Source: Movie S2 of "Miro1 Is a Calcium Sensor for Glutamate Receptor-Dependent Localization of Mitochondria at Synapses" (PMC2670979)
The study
The authors use live confocal imaging of cultured rat hippocampal neurons to ask how mitochondrial transport in dendrites is controlled, and test the role of Miro1, an outer mitochondrial membrane protein with GTPase and calcium-binding EF hand domains.

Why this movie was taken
It is the control condition for the glutamate experiments, in a neuron expressing only mtdsred2, a red fluorescent protein targeted to mitochondria, with no added Miro1. The signal is shown in greyscale: bright spots are mitochondria along a narrow strip containing a dendrite. Cells were perfused at 37°C; the treatment was 30 µM glutamate with 1 µM glycine (which allows NMDA receptor activation) for 10 min. Images were taken every 2 s in two periods, −3 to −1 min and 10 to 12 min relative to glutamate, so there is a time gap between them. The file opens with a text card reading "Control cell before glutamate"; it is not an image of the cell. No clock is visible in the frames supplied. Scale bar 10 µm.

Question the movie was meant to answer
How do mitochondria in the dendrite of a control neuron behave before and after glutamate treatment?

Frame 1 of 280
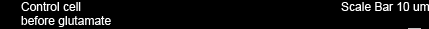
The system is the dendrite of a cultured rat hippocampal neuron and the mitochondria that supply it with ATP and buffer its calcium. In neurons generally, some mitochondria sit still, often near synapses, while others travel along microtubules, pulled by kinesin or dynein motors. Because dendritic microtubules have mixed polarity, either motor can carry cargo toward or away from the soma. Miro1, in the outer mitochondrial membrane, links the organelle to these motors through adaptors such as TRAK/Milton, and its EF hands make it a candidate calcium sensor.

The experiment probes whether excitation changes this traffic. Glutamate with glycine opens NMDA receptors, letting calcium into the dendrite. If calcium acts on the transport machinery, moving mitochondria should slow or stop; falling ATP or damage to microtubules could also halt them, so arrest alone would not identify the mechanism. This neuron carries only mtdsred2, which marks the mitochondrial matrix, so any response reflects its endogenous Miro1.

The opening card, "Control cell before glutamate", shows no cell, so the mitochondria's state cannot yet be judged. The coming period should give the resting baseline: which mitochondria are parked, which move, and in which direction.

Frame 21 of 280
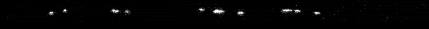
The dendrite holds its mitochondria as a sparse row of separate organelles rather than a continuous network. mtdsred2 marks about ten bodies, several in loose groups of two or three, with long stretches between them that lack detectable mitochondria, although dim ones could be missed at this contrast. Most are short, and a few are longer and brighter; each of these could be one elongated mitochondrion or neighbours too close to resolve.

With supply this patchy, ATP and calcium buffering are probably strongest near each mitochondrion, so motor-driven transport would be the way to serve the gaps or redistribute the organelles. The groups may mark places where mitochondria are held, perhaps near synapses, but synapses are not labelled here.

This is the first view of the cell, before glutamate, so it fixes starting positions only. One snapshot cannot tell parked mitochondria from travelling ones; displacement against this layout will.

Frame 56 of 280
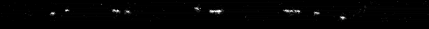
One mitochondrion is being carried along the dendrite by motors, while most others stay parked. The short organelle that lay alone beyond the central group runs steadily in one direction, overlaps the next group, emerges on its far side and then passes the single mitochondrion beyond. Such sustained, directed travel fits kinesin or dynein on microtubules rather than diffusion. It slows after that last encounter but keeps going, perhaps through motor switching, drag or a change of track. The parked organelles keep their places, so passing them did not dislodge them. Simple passing is likeliest, although brief fusion and separation cannot be excluded.

The bright central body lengthens the opposite way and now looks like two parts, suggesting that an overlapping mitochondrion is sliding out, or that one is stretching; its neighbour creeps the same way. With the soma unmarked, anterograde and retrograde cannot be assigned. Transport is therefore active in this dendrite before glutamate.

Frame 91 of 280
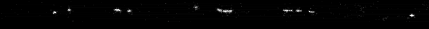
The travelling mitochondrion is driven by motors that can pull it either way. It pulls away from its last neighbour, backs up by about 9 µm on the scale bar, then runs forward again, faster than before the reversal, into the stretch that held no detectable mitochondria, where it has just paused. Its earlier slowing now looks like part of this stop, reverse and go behaviour. Opposing kinesin and dynein on one organelle, or a switch between oppositely oriented microtubules, could each reverse it; these images cannot separate them.

The central pair also changes course. Within a few images its rear end, which had extended away from the traveller's heading, is pulled in while its front end advances, so the pair shifts forward as one compact body. Its leading part then runs out until a clear dark gap separates the two, and by the end of the interval it is already backing up to touch its partner. Two overlapping mitochondria sliding apart and meeting again is likeliest, though fission is possible. The lone mitochondrion beyond the far group creeps back toward it, and that group's two parts separate slightly.

Most others stay essentially in place, so the resting baseline is a parked majority with a few bidirectional movers.

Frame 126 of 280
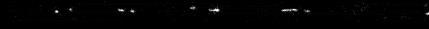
Motors carry the traveller out of the imaged stretch of dendrite, still on its forward heading, after a pause of a few images close to the edge. About 25 images later a bright mitochondrion appears at that same edge. It may be the traveller reversing, as it did before, or a different organelle, since its path outside the view is unseen.

The central pair reverses again. Its leading part runs back until the gap closes, and the compact body shifts against the traveller's heading with small back-and-forth steps, finally extending a thin rear end. Such repeated reversals suggest opposing motors pulling on partly anchored organelles. Because the two parts were clearly apart just before, this is better read as two mitochondria that separate and meet than as one deforming body; whether they fuse on meeting is not tested.

In the far group, the two separated parts close up again and the lone neighbour creeps closer; whether they fuse or merely touch cannot be resolved. The groups at the opposite end shift slightly the other way, perhaps because the dendrite itself moves a little. Nothing marks glutamate arrival, so this still looks like baseline, with long-range and local movement continuing.

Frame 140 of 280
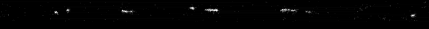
Motors carry the bright mitochondrion at the edge back into the dendrite, against the earlier traveller's heading. It moves quickly at first, then slows to near standstill in the stretch without detectable mitochondria, within about 1 µm of where the outgoing traveller had paused. That makes it either the traveller reversing or a second mobile organelle. The shared stopping place hints at a local tether or microtubule obstacle, although motor detachment or opposing motors could also slow it; stopping alone says nothing about calcium here.

Between the end pair and the central pair, one mitochondrion of a two-member group slides toward its nearly fixed partner until their signals join. Contact, overlap or fusion would look the same, as matrix mixing is not tested. Meanwhile one of the end pair creeps the opposite way. These opposed movements suggest organelles moving individually, rather than the dendrite shift I suggested earlier.

The central body keeps extending its rear end while its front holds, consistent with one-sided pulling or sliding. In the far group, the dim gap returns, favouring two touching mitochondria over stable fusion. The image sequence stays continuous, so this still reads as pre-glutamate baseline.

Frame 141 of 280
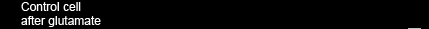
The neuron has now had 10 min of glutamate and glycine, but the card "Control cell after glutamate" shows no mitochondria, so their response cannot yet be judged. It does confirm that everything up to here was baseline: a parked majority, one or two long-range travellers and several organelles creeping or reversing locally.

About 11 min of dendrite life fall in the unrecorded gap. During that time NMDA receptors have probably admitted calcium, and any effect on Miro1 and the motors would already be established, so its onset and speed will not be seen. Mitochondria travelling as fast as the earlier mover could have crossed or left this stretch, so individual identities cannot safely be carried over, and changed positions alone would not reveal when movement occurred.

The useful test is movement within the coming period. If calcium halts transport, both long runs and local creeping should fade; continued runs would argue against a complete arrest.

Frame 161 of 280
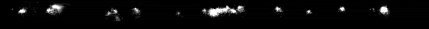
After 10 min of glutamate and glycine, the dendrite still holds its mitochondria as a sparse row of separate organelles, so the treatment has not cleared or dispersed them. Many are compact bodies standing alone. In the middle, a long, knobbly body shows several parts, with a main mass, a short oval part and two end parts, so several crowded mitochondria or one beaded organelle are likelier than one smooth tube.

The parked groups do not sit where they sat at baseline. Their spacing fits best if the strip now shows the same dendrite shifted by about a sixth of its length; the crowded body would then correspond to the far group, and many parked mitochondria would simply have stayed. Arrivals during the unrecorded gap remain possible, and glutamate need not be the cause.

The organelles also look about twice as broad and much brighter than at baseline. Calcium-driven rounding or swelling could broaden them, but some now-bright bodies fall near faint baseline spots on that alignment, so a change of focus or gain probably contributes. mtdsred2 does not report membrane potential or ATP output.

This first view after treatment sets new starting positions. It cannot yet show whether motors have stopped; long runs and local creeping are what to look for next.

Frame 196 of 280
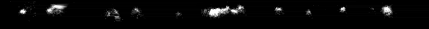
Mitochondrial transport in this dendrite has nearly stopped after glutamate. No organelle makes a long run. The isolated mitochondria keep their places to within about half a micrometre, and the long central body neither extends nor draws in an end, whereas at baseline the central pair repeatedly slid and reversed. A baseline interval of the same length contained a traveller that passed several parked organelles, so both long runs and most local creeping have faded.

The exception is the bright end mitochondrion, which creeps outward by about 2 µm, less than its own width, while the faint spot beside it stays put. Residual motor pulling, slow deformation or slight local dendrite movement could explain this.

Calcium entering through NMDA receptors may have uncoupled the organelles from productive motor movement, with endogenous Miro1 a candidate sensor; studies in other cultured neurons place Miro's EF hands in such calcium-dependent arrest (PMC4211407). ATP shortage, microtubule damage or tighter anchoring remain possible, and nothing here reports calcium. Travellers were few at baseline, so one quiet interval supports arrest without proving it is complete.

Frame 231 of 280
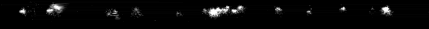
The mitochondria remain parked after 10 min of glutamate, and this second quiet interval makes a chance lull in traffic less likely. No traveller enters from either end, the isolated organelles hold their spacing, and the long central body keeps its outline and constriction, with no sign of sliding, fission or further joining. At baseline, stopped organelles soon ran or reversed again; here none of them makes a run.

The bright end mitochondrion is the one local exception. It creeps outward a little further, holds there, then draws back by nearly 2 µm within several images while its faint neighbour stays put. Because both of its ends move, flicker alone does not explain this. It could be a weak residual motor pull followed by recoil on a tether, or slow deformation of the organelle or its stretch of dendrite, so arrest is nearly but not strictly complete.

Motors moving cargo both ways seem to be affected together, which fits a shared control point such as endogenous Miro1 and its adaptors, though ATP shortage would also stop both. Mitochondria freed from motors need not drift visibly, since crowded cytoplasm restrains objects this large; stillness therefore cannot distinguish motor uncoupling from active anchoring.

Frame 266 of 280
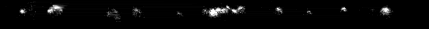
The mitochondria stay parked through a third interval, so this dendrite shows no sign of transport recovering within the recorded period after glutamate. No organelle enters, leaves or crosses a gap. The lone mitochondria and the crowded central body hold their places alike, the bright end mitochondrion now stays within about half a micrometre, and the two-part group near one end only flickers in outline, with neither part sliding past the other. Stillness along the whole stretch fits a signal acting throughout the dendrite, such as NMDA-receptor calcium reaching endogenous Miro1, better than a local blockage, although most of these organelles might have been parked anyway.

The mitochondria do not progressively swell or fragment, but their mtdsred2 signal keeps falling; most isolated ones are now about 15 to 40% dimmer than at the start of this period. The baseline organelles dimmed by a similar fraction over as many images, so bleaching by the imaging light is likelier than loss of the matrix protein. Arrest therefore continues without visible worsening of shape, which makes gross mitochondrial breakdown less likely but does not exclude ATP shortage. Light exposure or a spontaneous decline could also reduce traffic with time, and this movie has no untreated dendrite to rule that out.

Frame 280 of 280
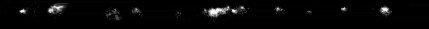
The mitochondria stay parked to the end of the recording, about 12 min after glutamate began by the stated schedule. None travels, and changes in their outlines are no larger than flicker. The crowded central body keeps the same dim gaps between its main mass, its short oval part and its end parts, and no part slides, splits off or joins another. This contrasts with the baseline central pair, whose members separated and rejoined within a few images.

Before glutamate the imaged dendrite had a parked majority plus a few organelles that ran, reversed or crept; in the whole recorded period afterwards no long run occurs and only one organelle makes a slow local excursion. Calcium acting through endogenous Miro1 is a plausible cause, and stopping could keep ATP supply and calcium buffering where synapses are active. The movie measures neither calcium nor Miro1, however, and in Miro1-knockout mouse neurons the little remaining traffic still responded to glutamate (PMC5067282), so Miro1 need not be the only sensor. Altering Miro1's calcium-binding EF hands, with calcium imaging and untreated dendrites alongside, would test that link.

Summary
Dendritic mitochondria supply ATP and buffer calcium locally, and motors on microtubules of mixed polarity can carry them either way. Miro1 links them to those motors through adaptors. Before glutamate (−3 to −1 min by the stated schedule, frames 21–140), most mitochondria here stayed parked. One ran past several parked neighbours (frames 21–56), reversed, ran on, paused (frames 57–95) and left the imaged stretch at about frame 100. A bright mitochondrion, perhaps the same one, came back in from frame 126. The members of the central pair slid apart, met again and reversed, and other grouped mitochondria crept. Each period holds 120 different images, which at the stated 2 s would last 4 min rather than 2, so events are dated by frame.

The interval across glutamate addition, about 11 min by the schedule, was not recorded. Afterwards (frames 161–280), the dendrite still held separate mitochondria and a crowded central body, but none made a long run. One bright end mitochondrion crept out about 3 µm and drew back by about frame 220; the other measured bodies barely moved. NMDA-receptor calcium acting through endogenous Miro1 could explain this, but neither calcium nor Miro1 was measured.

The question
In this control dendrite, mitochondria were mostly parked but included bidirectional travellers and local creepers before glutamate; afterwards movement almost stopped. The movie answers clearly for behaviour in the imaged stretches: frames 56, 91, 126 and 140 show movement, while 196, 231, 266 and 280 show near-complete arrest. It answers only partly whether glutamate caused the change, because travellers were few, the strip may be shifted along the dendrite after the gap, and there is no untreated dendrite. Companion movies help: after the same treatment, mitochondria also stop in a neuron given normal Miro1 (Movie S4) but keep running in one given Miro1 with altered EF hands (Movie S5), and some synaptophysin-labelled carriers still move (Movie S3). Those are other cells, but they make decline from imaging alone, or general failure of transport, less likely. This movie does not show when arrest began, whether it reverses, or whether calcium, Miro1, ATP shortage or microtubule damage is responsible; in mouse neurons lacking Miro1 the remaining traffic still responded to glutamate (PMC5067282).

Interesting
1. Mitochondria look about twice as broad and much brighter after the gap (frame 91 against 196). Calcium-driven rounding or swelling is possible, but a change of focus or gain could do the same. They then dim at a rate like the baseline's, probably from bleaching. Confidence in swelling is low. Imaging in z at fixed settings, with a membrane-potential dye, would test it.

2. The outgoing traveller paused (frames 91–95), and the incoming mitochondrion later stopped (frames 136–140), within about 1 µm of the same place. A local tether or microtubule obstacle could hold organelles there. Confidence is low to moderate, since this is two stops, perhaps by one organelle. Longer imaging with a synapse marker and a syntaphilin label would test it.

3. At baseline, the traveller and the central pair both reversed, which suggests opposing motors or track switching. I am confident of the reversals but not of the cause. Inhibiting kinesin or dynein singly often stops both directions (PMC8319186), so imaging microtubule polarity together with each motor on the same organelle would be more telling.

